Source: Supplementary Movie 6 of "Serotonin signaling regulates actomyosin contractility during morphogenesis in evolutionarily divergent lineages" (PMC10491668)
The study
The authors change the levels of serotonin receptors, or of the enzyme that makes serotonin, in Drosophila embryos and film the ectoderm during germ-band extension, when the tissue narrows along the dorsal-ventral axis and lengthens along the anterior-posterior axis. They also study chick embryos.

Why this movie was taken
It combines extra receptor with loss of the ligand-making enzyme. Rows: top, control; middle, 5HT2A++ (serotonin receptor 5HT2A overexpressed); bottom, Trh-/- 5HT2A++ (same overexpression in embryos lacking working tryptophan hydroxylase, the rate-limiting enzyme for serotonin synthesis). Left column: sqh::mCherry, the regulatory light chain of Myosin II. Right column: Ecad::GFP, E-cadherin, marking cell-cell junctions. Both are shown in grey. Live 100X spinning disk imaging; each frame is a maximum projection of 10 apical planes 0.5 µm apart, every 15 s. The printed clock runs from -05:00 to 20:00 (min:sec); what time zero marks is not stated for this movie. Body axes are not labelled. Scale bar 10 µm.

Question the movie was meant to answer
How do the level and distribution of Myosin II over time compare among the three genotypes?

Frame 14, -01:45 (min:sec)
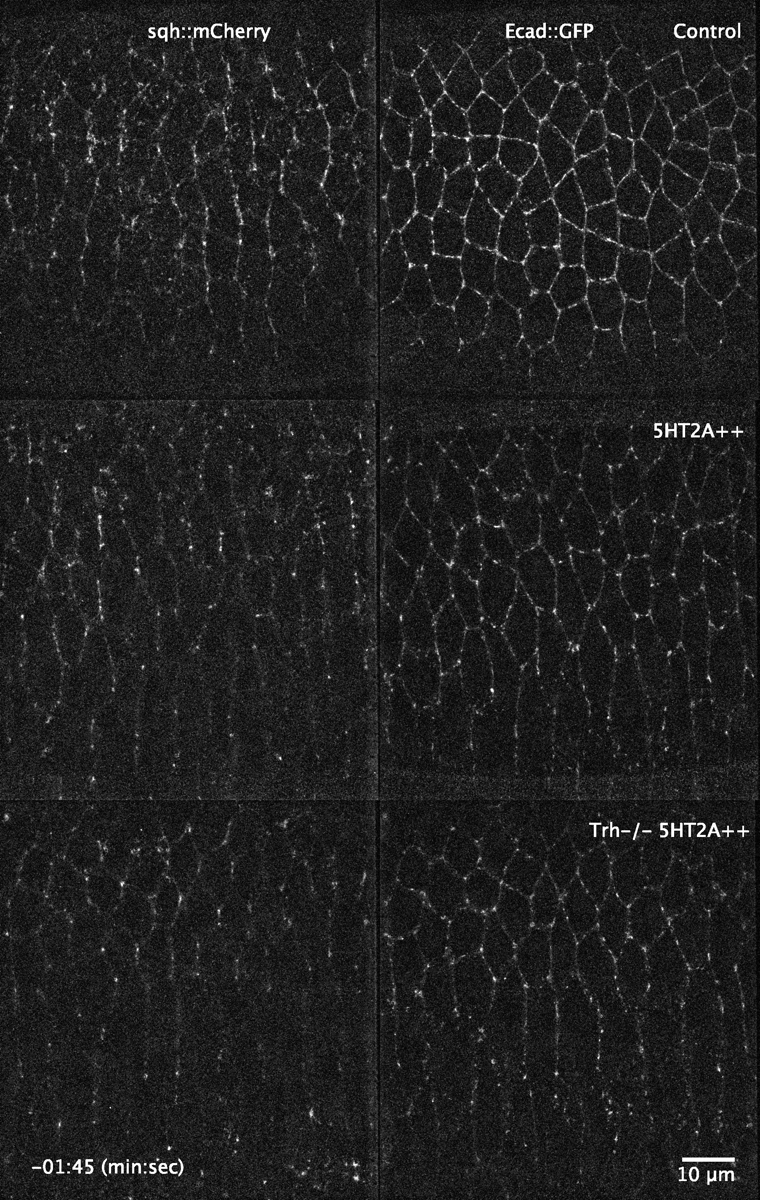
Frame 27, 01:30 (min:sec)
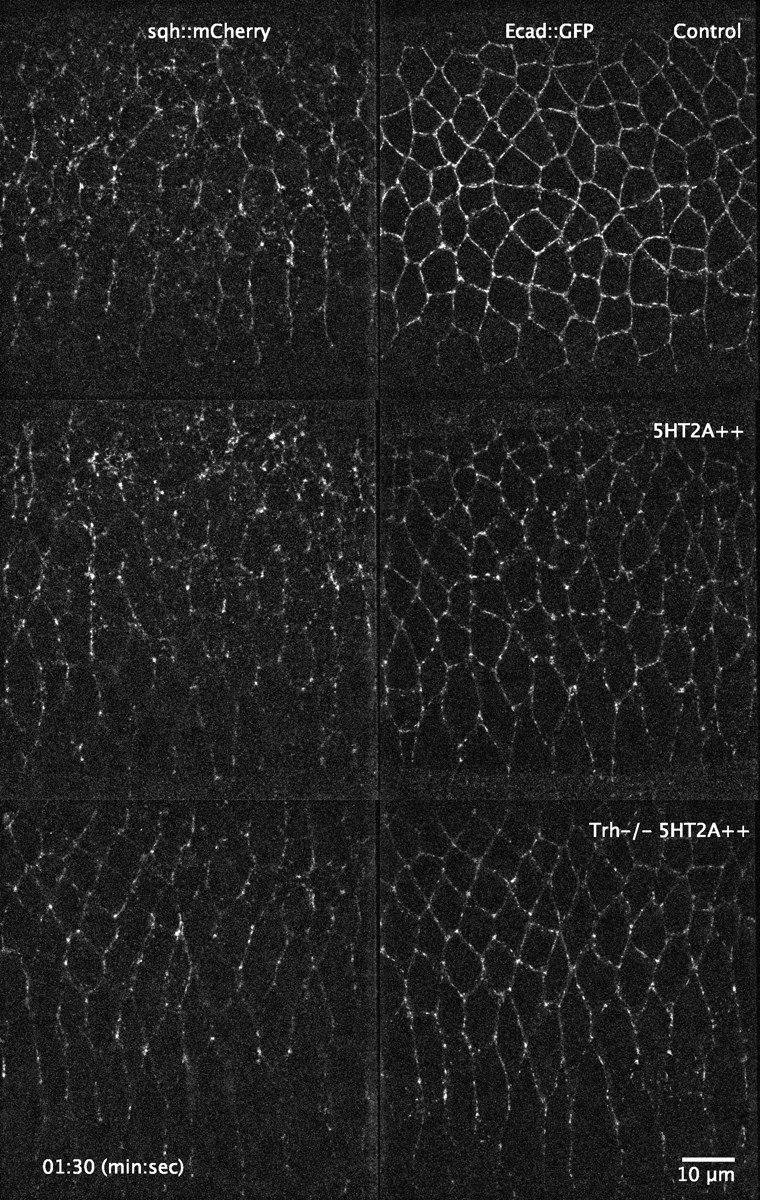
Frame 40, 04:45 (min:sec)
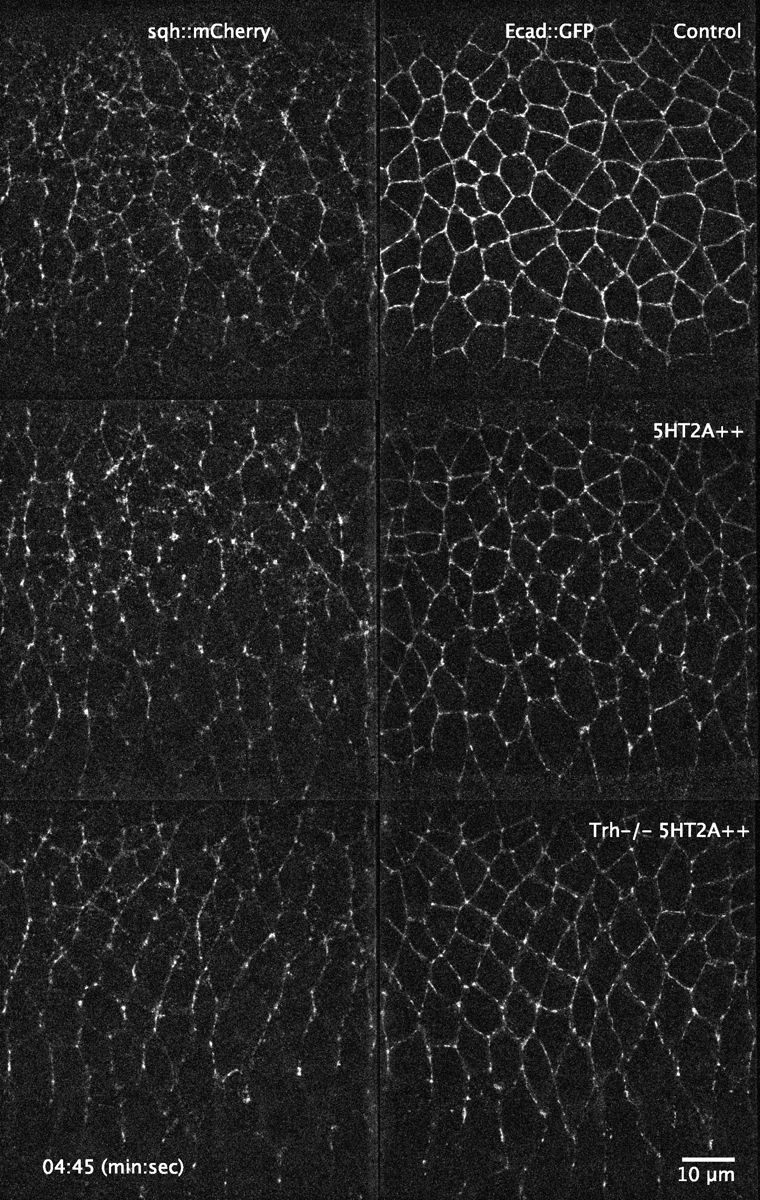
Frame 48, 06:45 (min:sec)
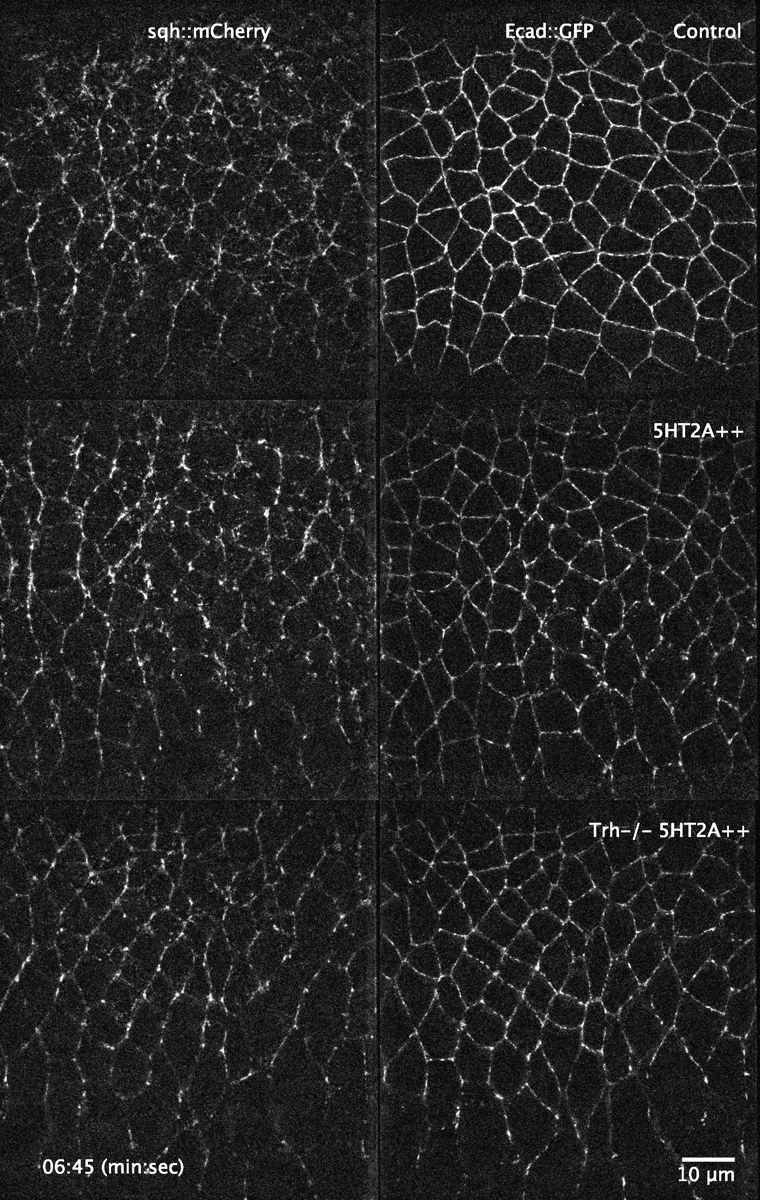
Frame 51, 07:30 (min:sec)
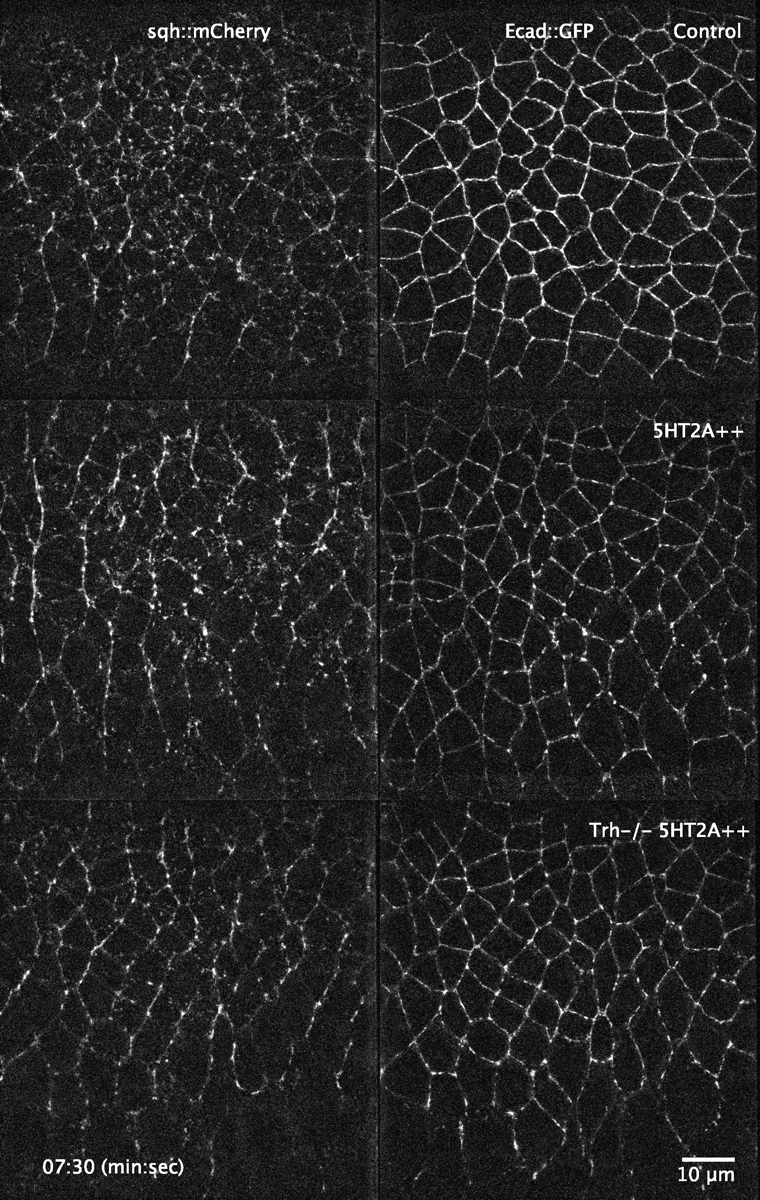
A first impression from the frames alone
Without Trh, the medial Myosin II pool falls below control instead of only losing the receptor's excess. If removing serotonin only cancelled the extra receptor's effect, Trh-/- 5HT2A++ should look like the control. Its apices instead stay nearly empty throughout, with brief moderate flares near 03:00 and 06:15. The control keeps a dense medial meshwork for most of the movie. Shifting by the 4-5 min lag in convergence does not close this gap, because the late Trh-/- apices are still sparser than the control at earlier clock times. Polarised junctional lines and neighbour exchange continue. Inference: endogenous serotonin, or another Trh product or genetic-background effect, may support medial pulsing more than junctional recruitment. Intercalation then seems to need little coarse medial activity. Limits are one embryo per genotype, unknown display scaling and possible differences in focal depth.

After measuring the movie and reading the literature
Blocking serotonin synthesis thins the cells' central myosin
In one filmed fly embryo that cannot make serotonin but carries extra receptor, contractile myosin over the middle of the cells was below the normal embryo's in all 101 frames, and the source paper already measures and reports this effect in 11 such embryos.

What could not be tested comes first: no rescue by serotonin or a Trh transgene was found in the passages read, neighbour exchanges were not counted, and the movie has one embryo per genotype.

In the germ-band ectoderm, Myosin II forms junctional lines and a medial meshwork over each apex. The first reader saw that an embryo lacking Trh, the enzyme for serotonin synthesis, has less medial myosin than control even with extra 5HT2A receptor.

The pixels agree. With a mask drawn from E-cadherin, medial signal in Trh-/- 5HT2A++ is below control in 101 of 101 frames, at 0.67 of its level; bright medial area is 0.28 of control. A segmentation-based measure agrees in 33 of 33 sampled frames. The mutant converges roughly 5 min late. Shifted by 5 min, 81 of 81 frames are still lower while junctions reach 1.06 of control; at 12 min the count falls to 46 of 53. Delay contributes but does not explain the gap.

Three points went against the reader. The two named flares are not distinct events. The apices are thinned, not empty. And extra receptor gives little medial excess: 5HT2A++ exceeds control in 18 of 101 frames, and Figs 1k and 2o show no increase.

One point went against clean selectivity. Unshifted junctions were lower in 89 of 101 frames (0.88), and Trh01 alone in Movie 4 had lower junctions too (33.0 vs 40.5). The paper's replicates find no significant junctional change.

The medial deficit recurs in 3 of 3 other movies with pathway loss (4 of 4 rows) and is absent in 2 of 2 rows with extra receptor or enzyme. The 5HT2A nulls lose junctions as well.

The source paper reports the finding and cites this movie. It states that in Trh01 5HT2A++ junctional levels match wild type and medial levels are significantly reduced, and plots it in Fig. 2o (8, 7 and 11 embryos; control vs Trh01 5HT2A++ P=0.0005). It also draws the reader's inference that serotonin matters for medial more than junctional recruitment. Crosses with one reporter copy and constant laser power answer the doubts on copy number and illumination.

Cause remains partly inferred: a background effect of the Trh01 chromosome is possible but less likely. Total tissue extension was near control (0.51 vs 0.53), in line with the paper's mild Trh01 phenotype, but this is one embryo. The finding is real and already published, so it scores low.

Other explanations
1. Genetic background of the Trh01 chromosome, or another Trh role. About 15 %. For: one allele, control is a yw cross, no rescue found. Against: 5HT2A nulls, an independent lesion, also lose medial myosin (3 of 3 rows; Fig. 1g). But those nulls lose junctions too, so they do not reproduce the selectivity.
2. Developmental delay. About 3 % as the whole cause. For: convergence starts roughly 5 min late, and at 12 min shift only 46/53 frames remain lower. Against: at 5 min, 81/81 are lower; the paper's Trh01 loss spans T0-T15 (Fig. 2c).
3. Focus, gain or sqh copy number. About 2 % as the whole cause. For: scaling unstated; mutant junctions somewhat low. Against: bright medial area is 0.28 of control while junctions are 0.88; one maternal reporter chromosome in all three crosses; laser power kept constant. Debris seen late in the mutant panel suggests, but does not prove, that the stack reached above the apex.
4. Only a receptor-driven medial excess is lost. Not supported: 5HT2A++ exceeds control in 18/101 frames, and Figs 1k and 2o show no increase.

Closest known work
PMC10491668 (the source, and the only paper opened): same genotypes, same movie, same result, with replicates and statistics. Left as new: nothing on the medial deficit; only the remark that tissue extension in this embryo is near control (0.51 vs 0.53), which the paper's 'mild effect' of Trh01 largely anticipates.
Not opened, leads only: PMC4915814 (search abstract, checks: polarised junctional myosin and intercalation in this tissue) and PMC13060839 (search abstract, a check: germ-band model with junctional myosin). Neither abstract as shown mentions serotonin.
Six searches returned no other paper on serotonin and medial myosin in this tissue.

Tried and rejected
First segmentation oversegmented cells and its numbers did not come back: discarded. Second segmentation under-detects mutant cells, so a segmentation-free mask was run on all frames. Flares at 03:00 and 06:15 tested and not found as events. A pure delay was tested up to 12 min: it weakens the deficit (46/53 frames) without removing it on average. Medial-junction correlation not interpreted, because both share a floor. Neighbour exchanges not counted, because mutant segmentation is too sparse.

